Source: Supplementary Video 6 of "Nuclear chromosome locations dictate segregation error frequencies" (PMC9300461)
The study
The authors ask whether individual human chromosomes differ in how they behave in error-prone mitosis, and whether their position in the interphase nucleus matters. They use single-cell sequencing, FISH and live imaging.

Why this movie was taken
It is from the live kinetochore-tracking experiments. An RPE1-hTERT cell (untransformed human line) stably expresses CENPA-GFP, marking centromeres/kinetochores, and Centrin1-GFP, marking centrosomes; both carry the same fluorophore and the movie is a single greyscale panel. The cell is treated with 62.5 nM Cpd-5, a low dose of an inhibitor of the mitotic kinase MPS1 that compromises attachment error correction and the spindle checkpoint. Low-dose SPY-595-DNA and SPY-640-tubulin were also used in these experiments; whether either contributes to the displayed signal is not stated. Six z-slices 1 µm apart were taken every 20 s; tracking used maximum-intensity projections, and this movie is probably one. The printed clock runs from 0 to 1020 s. Scale bar 5 µm.

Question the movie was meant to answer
How do kinetochore pairs that start at different places relative to the nucleus and the two centrosomes move and segregate during mitosis with Cpd-5?

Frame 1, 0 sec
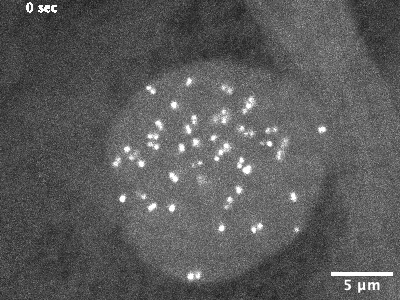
This is a human RPE1 cell at the start of mitosis. CENPA-GFP marks the centromeric chromatin on which each kinetochore is built, so a replicated chromosome should appear as two close spots, one per sister. Centrin1-GFP marks the centrioles within the centrosomes, which organise the spindle poles. Normally, microtubules capture the kinetochores, motors and microtubule dynamics carry chromosomes to the spindle equator, and wrong attachments are released and retried. MPS1 supports that correction and drives the checkpoint that delays anaphase. With Cpd-5 partly inhibiting it, the cell may separate its sisters before every chromosome is aligned and correctly attached, so a chromosome's starting position could affect its fate.

The chromosomes are now unaligned, with kinetochores scattered over about 15 µm and no metaphase plate. Many sisters are resolved as doublets roughly 0.6 µm apart in random orientations, as expected with little or no bipolar tension. A sharply bounded haze, probably unbound CENPA-GFP, fills the nucleus at about 1.5 times the cytoplasmic level, so the unlabelled envelope is probably still intact and the cell in late prophase. The brightest compact spot, on the nuclear rim, is probably one centrosome. No second is evident, so it may lie outside the imaged field or depth; the other outlying signals, including a bright doublet on the lower rim, are probably kinetochores. Kinetochores start roughly 3 to 17 µm from the visible centrosome, so chromosomes face unequal journeys.

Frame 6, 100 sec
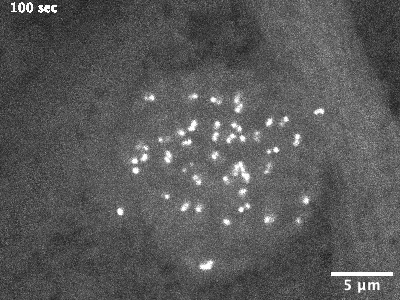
The nuclear envelope has probably broken down during this interval, taking the cell from late prophase into prometaphase. The edge of the nuclear haze softens from about 40 s, and by 100 s the excess of nuclear over cytoplasmic signal has fallen by roughly 40% while the neighbouring cytoplasm brightens slightly, as if the nuclear pool is leaking out; bleaching alone would not do this. A fainter haze still surrounds the chromosomes.

Chromosomes start moving inward as the barrier fails. Kinetochores near the visible centrosome and at the lower rim withdraw about 1–1.5 µm toward the nuclear interior, while the centrosome shifts about 1 µm along the old rim and is left outside them. The nearest kinetochores therefore move away from that pole, so capture and pulling by it does not explain their motion. Contraction of actomyosin on the nuclear remnant fits better: in RPE1 and U2OS cells such a network forms around the nucleus, and its contraction pushes peripheral chromosomes inward just after envelope breakdown (PMC13258745). Actin is unlabelled here, and capture by the unseen pole could contribute. Sister doublets remain variably oriented and no plate has formed.

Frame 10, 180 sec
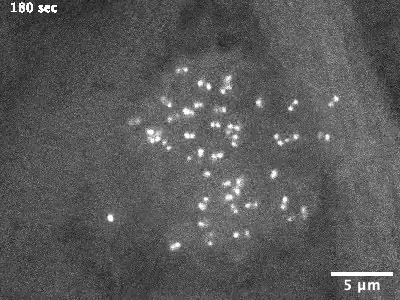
The spindle is now moving chromosomes in different directions according to where they lie. The visible centrosome drifts about 1 µm outward, perhaps pushed by motors, while the other pole is still not evident. The kinetochore cluster on the lower nuclear rim splits: one part travels about 3 µm, closing on the visible centrosome, while a doublet joins the main group. On the opposite side, a doublet moves about 2 µm away from that centrosome, and the outlying upper pair moves more than 1 µm outward with its sisters still only about 0.7 µm apart. Dynein or one-sided attachment probably drives such poleward trips, the outward ones perhaps toward the unseen second pole.

Most kinetochores spread into a broad band facing the visible centrosome, with the uppermost moving outward, perhaps displaced by the growing spindle. Several central sister pairs now share a similar orientation, suggesting early biorientation, but attachments are unseen. Nothing yet distinguishes a Cpd-5 effect from ordinary prometaphase.

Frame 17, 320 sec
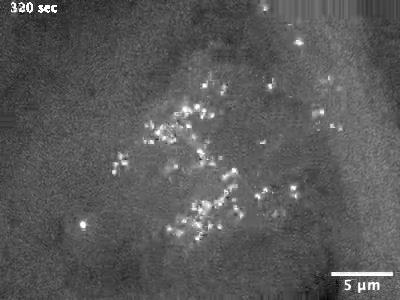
Chromosome sorting is under way: most kinetochores are congressing, while a minority are carried toward the poles. The scattered central kinetochores have gathered into two dense clusters joined by a thin chain, a bent, immature plate. Two or three pairs on the lower side away from the lone centrosome move 1–3 µm toward or into it, and the poleward traveller noted earlier now borders the lower cluster. Peripheral kinetochores elsewhere diverge. One group has pulled about 3 µm toward the lone centrosome and detached from the plate, and several opposite pairs drift 2–3 µm outward, probably drawn to the other pole by dynein or one-sided attachments.

That second pole probably now comes into view. A bright, compact spot appears at the upper edge of the field at 220 s, beyond all the kinetochores, and moves about 3 µm inward while the lone centrosome moves about 2 µm outward. The two stay about 23 µm apart, so the spindle is shifting and turning rather than lengthening. A dimmer spot beside the new pole remains unidentified. The outlying upper pair dims as it drifts toward this pole, probably passing out of focus. Compression now obscures sister orientation. Sisters have not visibly disjoined; premature anaphase would strand these polar chromosomes.

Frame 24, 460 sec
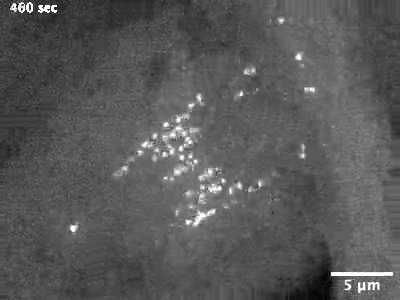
The spindle is now reclaiming many of its off-plate chromosomes, and its bipolar axis is easier to read. A pair between the plate and the second pole travels about 2.5 µm inward within 40 s and merges with the plate. The outward-lying kinetochores beside the lower cluster follow, moving about 3 µm. Such glides fit CENP-E transport or force from newly bioriented attachments. On the lone centrosome's side, part of the detached group rejoins, leaving a tail of kinetochores that still points poleward.

Many kinetochores now form short rows parallel to the tail, suggesting biorientation under tension. This axis runs from the lone centrosome's side toward the brighter upper spot, which supports that spot as the second pole. The poles remain about 23 µm apart, with little further elongation.

Several pairs remain near the second pole, and one moves poleward as another heads inward. Sisters have not visibly disjoined, so these stragglers could still align before anaphase.

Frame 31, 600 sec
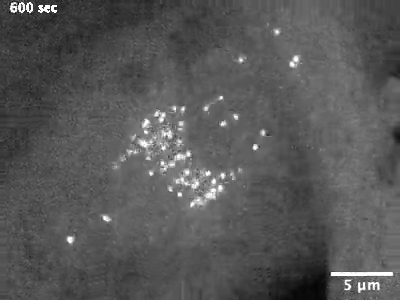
The spindle is now aligning stragglers from the second pole while losing a chromosome from the plate's edge toward the other. One pair leaves the second pole's vicinity and glides about 7 µm plateward, mostly within 80 s. Traced back through a dim spell at 240–300 s, it is probably the outlying pair that began at the upper nuclear edge. Two more follow by roughly 2–4 µm, and the plate compacts. The sisters of these travellers now sit about 1.1–1.5 µm apart, against about 0.6 µm at the start, roughly along the spindle axis, so they are probably coming under bipolar tension. CENP-E may start such runs; other work favours a model in which the movement itself depends on biorientation (PMC12540835). They still move as pairs, so this is not anaphase.

Meanwhile, a kinetochore signal, probably an unresolved pair that had sat on the plate's lone-centrosome side since about 320 s, leaves from between the two clusters and travels nearly 6 µm toward that centrosome, steadily at about 3 µm/min. It probably holds microtubules from that pole only, an error MPS1 inhibition would leave harder to correct, though untreated cells make such excursions too. Another pair has reached the second pole, and one remains nearby. The poles stay about 23 µm apart.

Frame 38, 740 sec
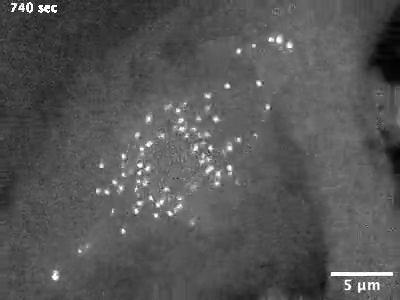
The cell enters anaphase with chromosomes still unaligned. Until 640 s the plate is contiguous; by 680 s it has loosened and some off-plate sisters have parted, and by 740 s two kinetochore groups lie about 6 µm apart across a cleared centre. Separase has probably cut cohesin, and shortening kinetochore fibres are pulling the sisters poleward. The poles separate from about 23 to 26 µm, although the lone centrosome began moving before the split.

Three late-congressing pairs seem bioriented despite never reaching the plate: after disjunction, single kinetochores lead toward the second pole while their partners appear to head the other way. In contrast, the chromosome near the lone centrosome follows that pole, resolving only into a close, faint doublet. Signals near the second pole likewise stay there, though centrioles confuse the count. Both sisters of these polar chromosomes will probably enter one daughter. Untreated cells normally hold anaphase for such unaligned chromosomes; onset about 10 minutes after apparent envelope breakdown fits a checkpoint weakened by Cpd-5.

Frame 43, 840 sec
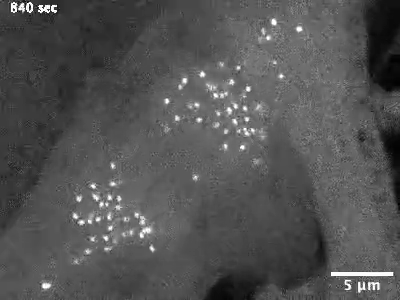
The spindle completes most of its chromosome segregation, but one signal is left behind. The two main kinetochore groups move from about 6 to 13 µm apart. The poles separate by only 2–3 µm, to about 29 µm, so more than half of the gain is anaphase A: the groups close on their own poles by about 2 µm each on average, probably as kinetochore fibres shorten.

The laggard is a faint, smeared signal at the edge of the midzone until 780 s. It then sharpens into a spot that drifts only about 1 µm toward the second pole. A merotelic kinetochore, pulled by both poles, would stall like this, and weakened MPS1 is known to produce lagging chromosomes in other human cells (PMC2408436); an unseparated pair remains possible.

The polar doublet near the lone centrosome stays on that side as the arriving group catches up, strengthening the case that both sisters enter one daughter. Signals beside the second pole gather closer to it. Its two brightest spots move from about 1 to 2 µm apart. Two centrioles of one centrosome would usually stay closer than this, so one spot is probably the centrosome and the other a kinetochore pair that had reached the pole.

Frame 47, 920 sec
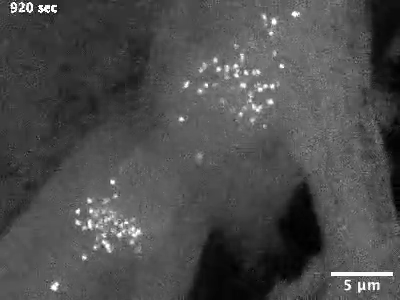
The cell is now pairing late anaphase with the first signs of cytokinesis. Its margins draw in toward the midzone: a notch forms on one flank, and on the other the cytoplasm withdraws from the neighbour, opening a gap. RhoA-driven actomyosin contraction probably underlies this, though only the first notch resembles a furrow. The main kinetochore groups separate from about 13 to 15.5 µm while the poles stay about 29 µm apart, so anaphase A supplies nearly all the gain. The group near the lone centrosome also packs tighter, perhaps as kinetochore fibres focus.

The laggard creeps about 1.5 µm toward the second pole, slightly slower than the group ahead, staying about 6–7 µm behind that group's centre as it dims and smears. Merotelic stretching or defocus could explain this. Another trailing kinetochore stays at that group's rear edge.

The two brightest second-pole spots separate no further. The outer now looks double, like the lone centrosome, which supports it as the centrosome and the inner one as kinetochores.

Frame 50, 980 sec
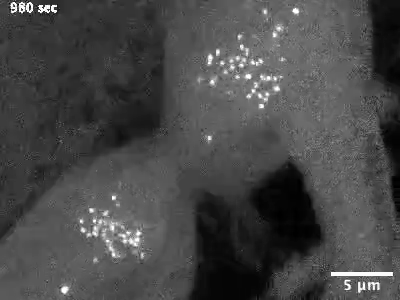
The cell is now clearly in cytokinesis. Both flanks indent between the two kinetochore groups, narrowing the waist from roughly 10 to about 5 µm, so the second margin I doubted at 920 s now also looks like a furrow. This speed fits a contracting actomyosin ring, though myosin is unlabelled. Anaphase movement slows: the main groups part by only about 1 µm more, to nearly 17 µm, while the poles stay about 29 µm apart.

The laggard sharpens and advances nearly 2 µm toward the second pole, closing slightly on its group. If it is merotelic, that pole may be winning, perhaps because opposing microtubules are weakening. It now sits about 3 µm inside that side of the waist, so that daughter will probably inherit it, with a risk of forming a micronucleus. The other trailing kinetochore fades by 960 s, probably leaving the imaged depth, so its fate is lost. Signals near the second pole remain there.

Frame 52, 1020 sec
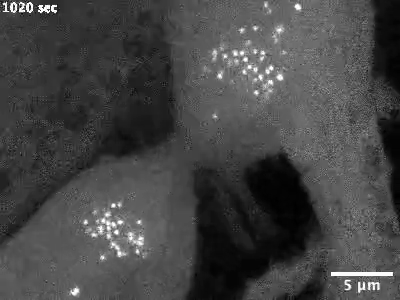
Cytokinesis is advancing quickly while chromosome movement has nearly finished. The waist narrows from about 5 to 2 µm in 40 s, as expected of a constricting actomyosin ring. The main kinetochore groups gain only about 0.5 µm, to about 17 µm, and the poles hold at about 29 µm, so the spindle is barely elongating.

The laggard is the exception: it moves nearly 2 µm toward the second pole and closes to about 4 µm behind its group's rear edge, while dimming. If merotelic, it has probably been largely won by that pole. It now lies about 4 µm inside that daughter, so inheritance there looks likelier and trapping in the furrow less so. It could still rejoin the main nucleus or form a micronucleus; the movie ends before nuclear envelopes visibly reform.

Signals beside the second pole remain ahead of their group. Starting position alone does not explain the outcomes here: many outlying pairs aligned, including probably the one that began at the upper nuclear edge, whereas one polar chromosome had left the plate's edge.

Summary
A dividing cell must attach each chromosome's sister kinetochores to opposite spindle poles before cohesin is cut. MPS1 helps correct wrong attachments and delays anaphase until they are fixed; here Cpd-5 partly inhibits it. At 0 s, CENPA-GFP shows scattered sister pairs inside a hazy nucleus with one centrosome on its rim. The haze loses its edge and much of its contrast by 100 s, probably marking envelope breakdown, as peripheral chromosomes move inward. From 180 to 320 s most kinetochores gather into a bent plate while others move poleward, and the second pole comes into view about 23 µm from the first. Between 320 and 600 s many stragglers return, but one chromosome leaves the plate's edge for the lone centrosome. Sisters begin separating around 680 s with chromosomes still unaligned, and the two groups are about 6 µm apart by 740 s and 17 µm by 1020 s. One kinetochore lags before entering the second-pole side. A furrow narrows the cell from about 920 s, reaching a waist of roughly 2 µm at the end. The timing fits a weakened checkpoint: here anaphase comes about 10 minutes after the haze disperses, whereas in the study's companion movie of a cell with the same markers and no stated drug it comes after about 21 minutes, with every kinetochore aligned. That is still one cell of each.

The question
This movie answers it partly. It shows varied routes: central and many outlying kinetochores join the plate (0–460 s), some pairs near the second pole glide inward late and split off-plate as if bioriented (600–740 s), and others remain by that pole. One of the late gliders is probably the pair that began farthest out on the upper nuclear edge; it visited the second pole before moving plateward, although it was dim from 240 to 300 s. The chromosome near the lone centrosome stays there through anaphase (600–840 s), so both its sisters probably enter one daughter. However, that chromosome had sat on the plate's edge from about 320 s and left only at about 480–600 s. A distant start was therefore not sufficient for missegregation, and late loss from the plate's edge could also cause it. That chromosome was not traced to 0 s, the second pole was not evident until 220 s, and chromosome identities are unknown. One cell cannot establish a positional bias.

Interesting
First, off-plate pairs stretch to about 1.1–1.5 µm at 600 s, and their sisters later appear to part in opposite directions. Biorientation may therefore not require reaching the plate, which agrees with recent work coupling congression to biorientation (PMC12540835). I am fairly sure of the stretch, less so of the attachments. Cold-stable microtubule imaging with tension sensors could test it.

Second, the laggard stays behind while the main groups separate, then catches up at 920–1020 s as they slow. A merotelic attachment may be yielding to one pole. Confidence is moderate, because an unseparated pair is possible. Correlative electron microscopy or laser-cutting its fibres could test this, and longer imaging with a nuclear-envelope marker would show whether it forms a micronucleus.

Third, from 740 to 1020 s the kinetochore groups gain about 11 µm while the poles gain only about 3 µm, so anaphase A dominates. I am fairly confident of this, although projection hides depth. Whether Cpd-5 or the crowded neighbours limit spindle elongation is a guess; compare untreated and isolated cells in three dimensions, followed through late anaphase.

